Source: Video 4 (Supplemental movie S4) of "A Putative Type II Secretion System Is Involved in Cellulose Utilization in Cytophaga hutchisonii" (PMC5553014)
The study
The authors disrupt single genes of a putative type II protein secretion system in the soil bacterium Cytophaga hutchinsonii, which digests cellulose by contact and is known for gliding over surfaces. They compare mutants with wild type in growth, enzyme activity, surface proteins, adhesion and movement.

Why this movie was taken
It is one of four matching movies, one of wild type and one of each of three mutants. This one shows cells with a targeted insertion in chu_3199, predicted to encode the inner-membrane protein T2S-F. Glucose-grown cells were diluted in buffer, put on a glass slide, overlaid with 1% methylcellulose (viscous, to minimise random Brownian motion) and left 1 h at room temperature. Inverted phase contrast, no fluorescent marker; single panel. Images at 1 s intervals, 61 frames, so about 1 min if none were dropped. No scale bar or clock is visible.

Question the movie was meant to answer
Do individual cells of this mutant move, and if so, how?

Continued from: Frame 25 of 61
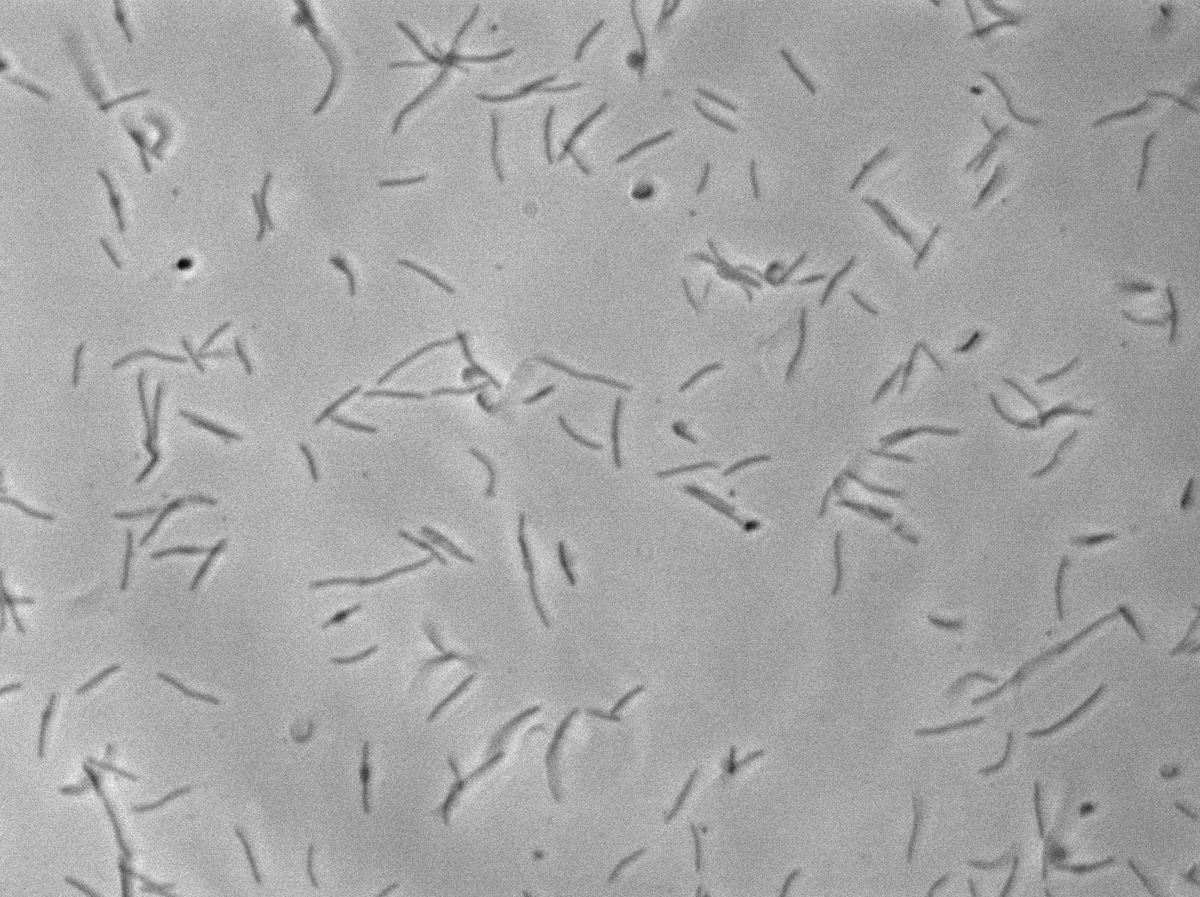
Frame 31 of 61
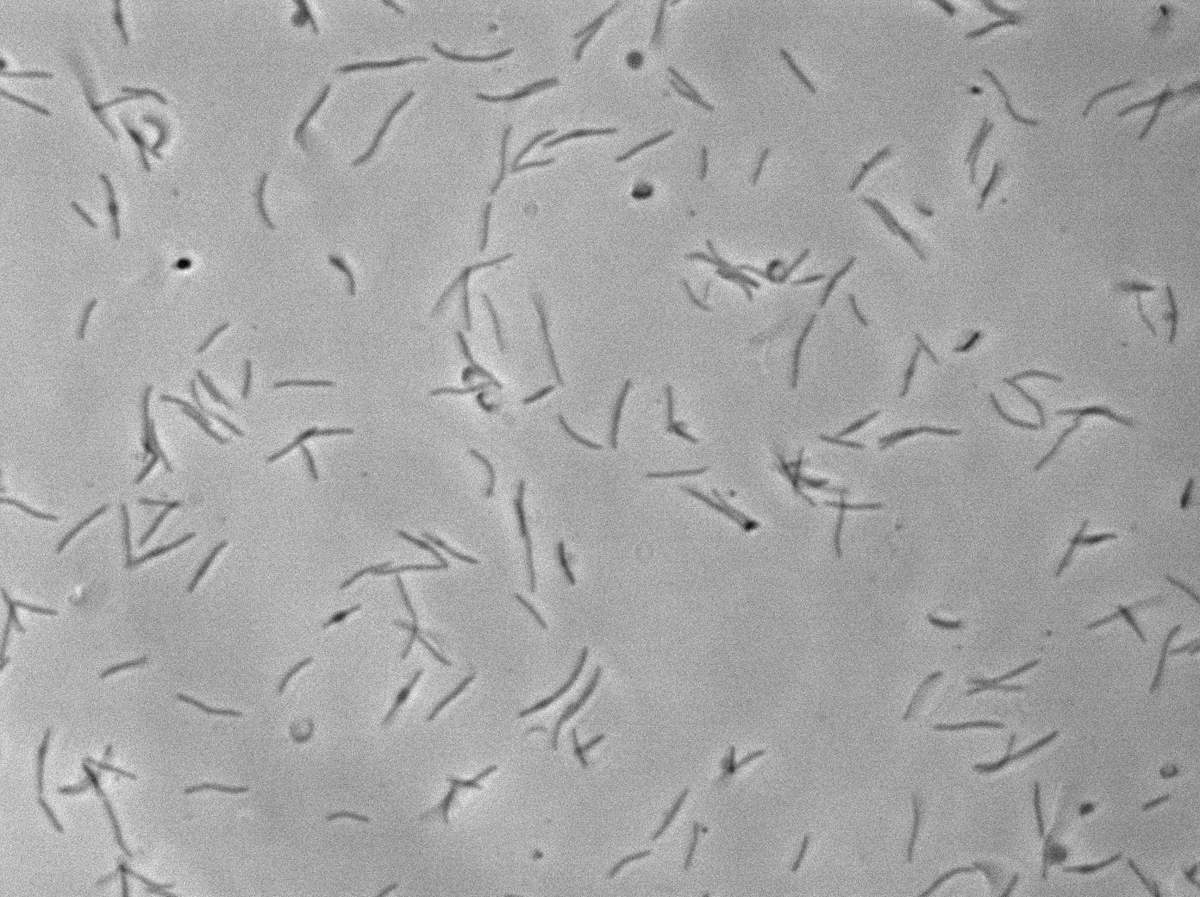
The T2S-F mutants are still gliding, and weakened contact with the glass proves reversible. Members of the blurred group below centre-left sharpen over about three seconds while the group touches a neighbouring rod. They then separate from it, and one cell extends upward until it meets the chain above. Adhesins probably regained purchase as these cells settled, restoring useful thrust, although sharper focus alone cannot prove attachment.

The star near the top holds for about a second, then its cells slide apart in different directions, so the shared contact was temporary. Below the centre, a rod slides lengthwise out of a side-by-side bundle and clears it over about three seconds while its companions remain. To the right of centre, by contrast, a loose fan draws into a compact crossed cluster, leaving other rods behind, so contacts can also gather cells.

One rod with a dark mid-body swelling turns about 35°, mostly in the first two seconds, while shifting forward; again, uneven grip could produce the turn.

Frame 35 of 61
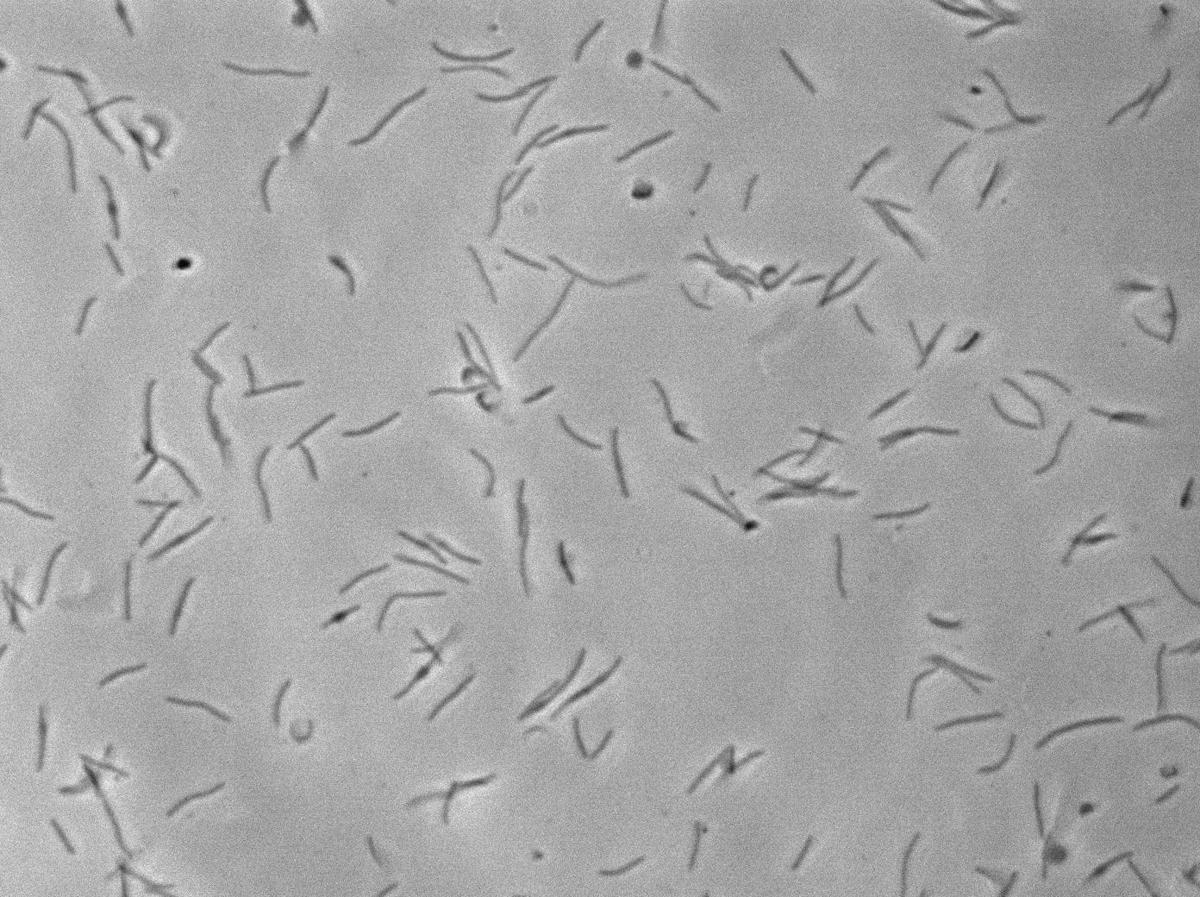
The T2S-F mutants keep gliding, and cells leaving a shared contact follow their own axes. Right of the centre, a crossed pair separates nearly at right angles: one rod heads down, the other right. The compact cluster beside it opens into a spread, so that gathering was temporary too.

Starts remain independent. In a V-shaped pair on the left, the upright rod rests for about two seconds, then slides down roughly a body length over the next two while its partner shifts the other way. Nearby, a rod leaves a side-by-side bundle, reaches a branched group within about two seconds and rests, perhaps blocked or disengaged; a group member then slides away from it.

Below centre-left, a long straight rod (or two linked cells) folds sharply within a second, probably because one part grips and turns while the other lags. Near the top, another rod glides left over a body length while its curved neighbour stays put, again arguing against drift.

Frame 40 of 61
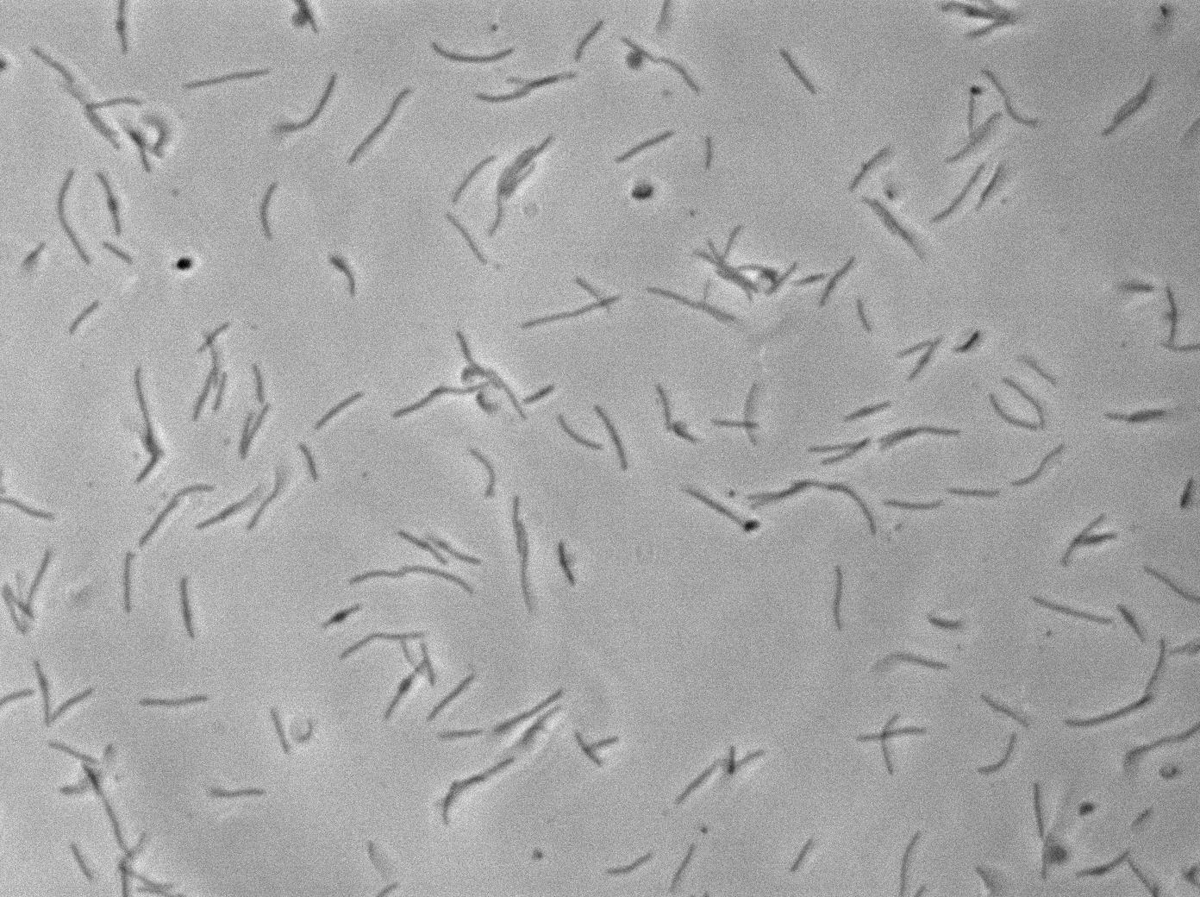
The T2S-F mutants are still gliding, with no sign of the activity fading, and some cells now join end to end. Left of the lower centre, one rod inches along its axis until its tip meets a neighbour, so the two look like a single long arc in the last second. This supports the earlier view that some apparent filaments are chance contacts.

At the centre, a curved rod glides rightward about a body length over five seconds, while the straight rod that had touched it swings to a shallow angle. In the spread cluster to the right, a cell slides outward and curves downward, perhaps with its gripping front steering the flexible body.

Contacts on the left stay brief: one rod slides into another, mostly within a second, holds a Y shape, then parts as the partner swings. Below, an isolated rod arches and straightens within about two seconds, possibly because its front briefly lost speed or grip while its rear kept pushing.

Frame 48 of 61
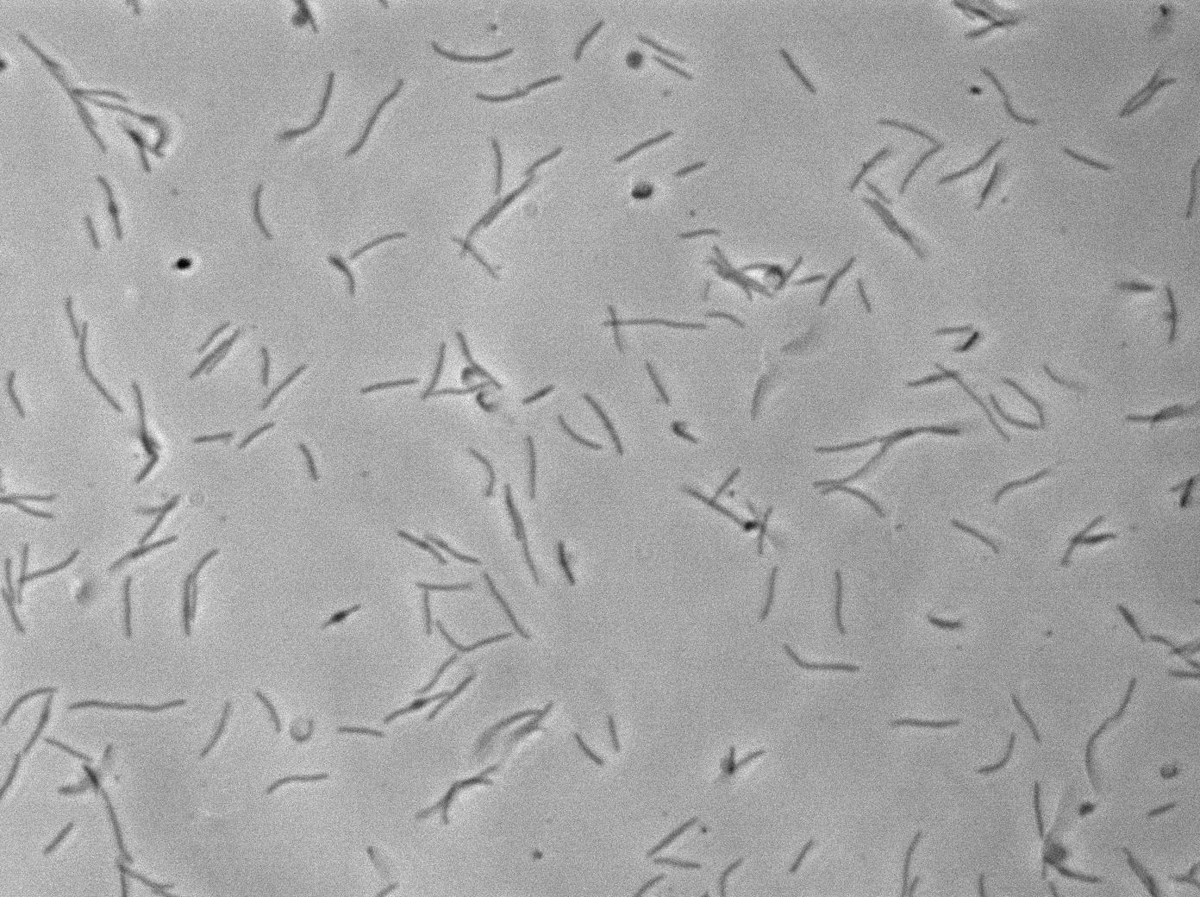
The T2S-F mutants are still gliding after about 47 seconds, and cells still reverse. Near the lower left, a wavy rod advances along its axis, backs up by roughly a quarter of its length within about a second, then goes forward again to finish almost a body length ahead. In *F. johnsoniae*, adhesins travel toward both poles, so a change in which ones grip could produce this; elastic recoil from a stuck point is also possible.

Above it, another rod leaves its partner, glides down more than a body length in about three seconds, meets a resting cell and swings alongside it. The resting cell barely moves, so the newcomer probably supplies the thrust.

The long arc noted last time breaks within a second, confirming a passing contact. In the T-shaped pair right of centre, the crosspiece departs, and the upright later blurs, probably lifting off the glass.

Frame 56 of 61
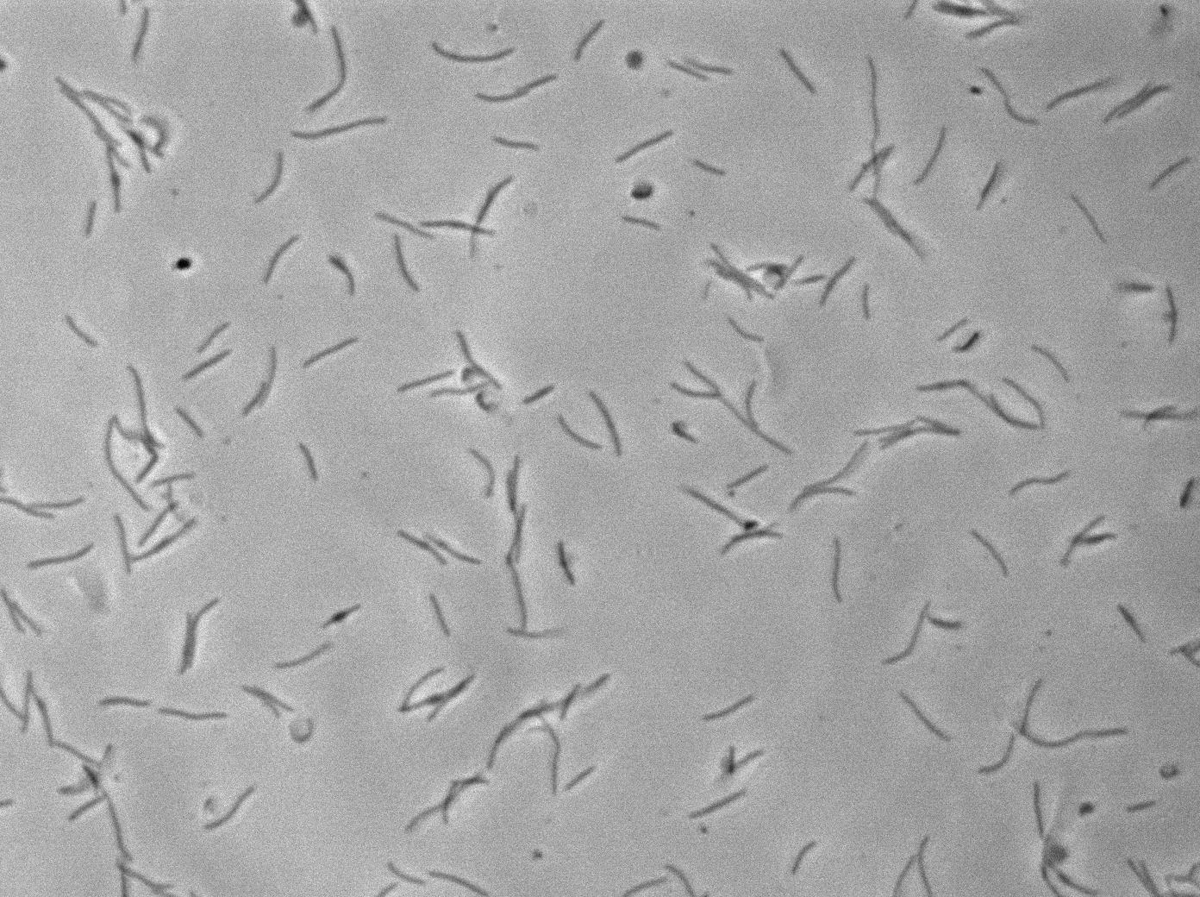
The T2S-F mutants are still gliding at about 55 seconds, and some follow curved paths. Near the lower left, one rod travels up and to the right for about four seconds, covering nearly two body lengths as its axis turns from steep to shallow, then rests for the final seconds. At the lower right, a long wavy rod swings from upright to nearly horizontal as it glides to its neighbours. Its lower end leads while the rest follows, so grip near the front probably steers the flexible body.

Below the centre, the open square of rods breaks up; some join the cells above in an uneven column, while one upright rod stays behind, almost still. Another rod slides left to a fixed, ring-shaped body and ends beside a neighbour in a narrow V, so such an obstacle need not trap a cell. The long straight "filament" at the lower left splits into two cells with a widening gap.

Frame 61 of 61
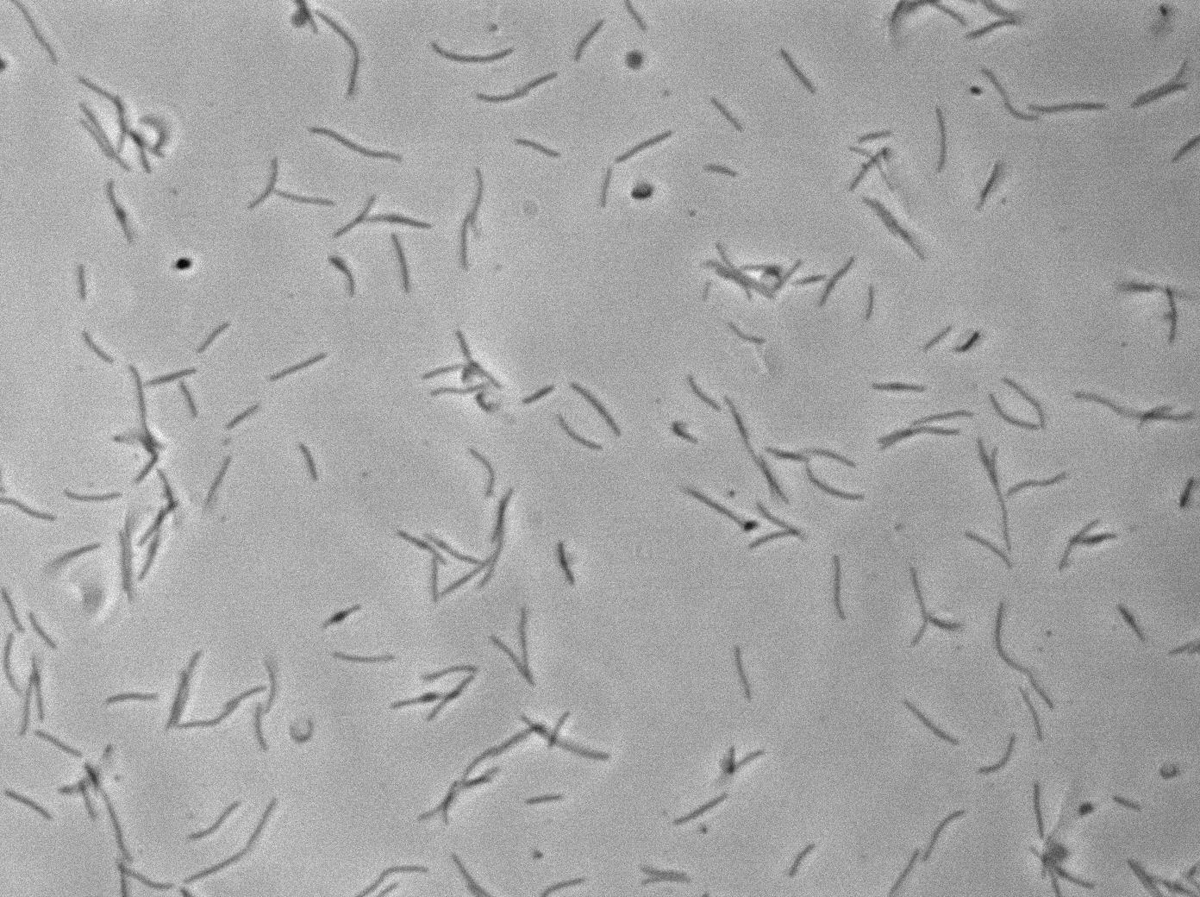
The T2S-F mutants are still gliding in the last five seconds, with no visible loss of activity. The uneven column below the centre breaks up as one member swings away and its tip meets the side-by-side pair to its left. An isolated rod below that pair shifts up and back by less than half its length for about four seconds, then slides up roughly its own length within the last second to join them, a sudden start after small reversals.

At the lower right, the long wavy rod continues past its neighbours and curves upward, its body following much the same bent path, which strengthens the idea that grip near the front steers it. One curved neighbour stays fixed, while a slim upright one slides down by about half its length and back up, so cells in contact keep their own rhythm. Many rods elsewhere stay still.

So individual mutants do move, by intermittent, self-driven gliding along their own axes, with reversals. The disrupted T2S-F gene is therefore not essential for gliding under these conditions, provided the insertion abolishes its function. A subtler effect on speed, adhesion or moving fraction would need the wild-type comparison.

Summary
*Cytophaga hutchinsonii* has no flagella. In its relative *Flavobacterium johnsoniae*, envelope motors carry adhesins along the cell, and adhesins that grip the surface push it forward; this system is probably similar, since deleting type IX secretion genes impairs gliding in *C. hutchinsonii* too (PMC7906972), although the movie shows no molecules. The mutants were already gliding within the first 4 s, many along their own long axes and in different directions. Between 4 and 20 s, rods ran, rested, reversed and restarted independently, and several apparent filaments came apart into separate cells. From 20 to 34 s, encounters built and dissolved small groups, including a star that formed by 24 s and soon dispersed. One crossed group blurred, probably lifting off the glass, then sharpened, and its cells moved apart again. Between 39 and 47 s, a wavy rod backed up before advancing again. From 47 to 60 s, some flexible rods followed curved paths. Activity did not fade: about 38% of isolated rods moved more than a tenth of a body length in each second, early and late alike, while some neighbouring cells never moved away.

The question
Yes: individual chu_3199 insertion mutants move, by intermittent gliding along the cell axis, with pivoting, bending and frequent reversal. The movie answers this clearly. Frames 1–5 and 5–8 show lengthwise travel beyond a body length in some cells; frames 8–11 and 14–17 show stops and starts; frames 56–61 show gliding persisting to the end. About 95% of clear one-second moves of isolated rods lie within 30° of the cell's axis. Stationary neighbours and fixed particles rule out drift or flow as the general cause. The "how" is answered only partly: movement is visible, but motors and adhesins are not. In the matching wild-type movie, moving rods cover a similar distance per second (about 0.2 body length in both) and slightly more rods move (about 43%). With one field per strain, and this one more crowded, that difference cannot be assigned to the gene. Independence from T2S-F also requires that the insertion abolishes its function.

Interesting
1. Some rods, including a curved cell left of centre and an arched pair to the right, hold their positions in frames 1, 11, 25, 40 and 61 while neighbours glide. They may be overly adherent, de-energised or dead. I am confident they stay put, not why. Viability and membrane-potential dyes, longer recordings and wild-type counts would test this.

2. Many rods shuttle back and forth: one near the top reverses repeatedly in frames 3–13, and roughly four in ten pairs of successive clear moves by isolated rods change direction, in this mutant and in wild type alike. A long rod also bends along its own path (frames 48–61). Grip could switch between poles, with the leading end steering; elastic recoil could explain short reversals. I am confident of the behaviour, less of the exact rate, and unsure of the cause. Labelled adhesins, imaged faster with cell tracking, would help.

3. Several rods carry a dark mid-body thickening (clear in frames 25 and 40), and at least one such cell shifted and turned. It could be a division site, stored material, envelope stress or overlapping cells. Confidence is low. Membrane and DNA stains, with wild-type and complemented strains, would distinguish these.

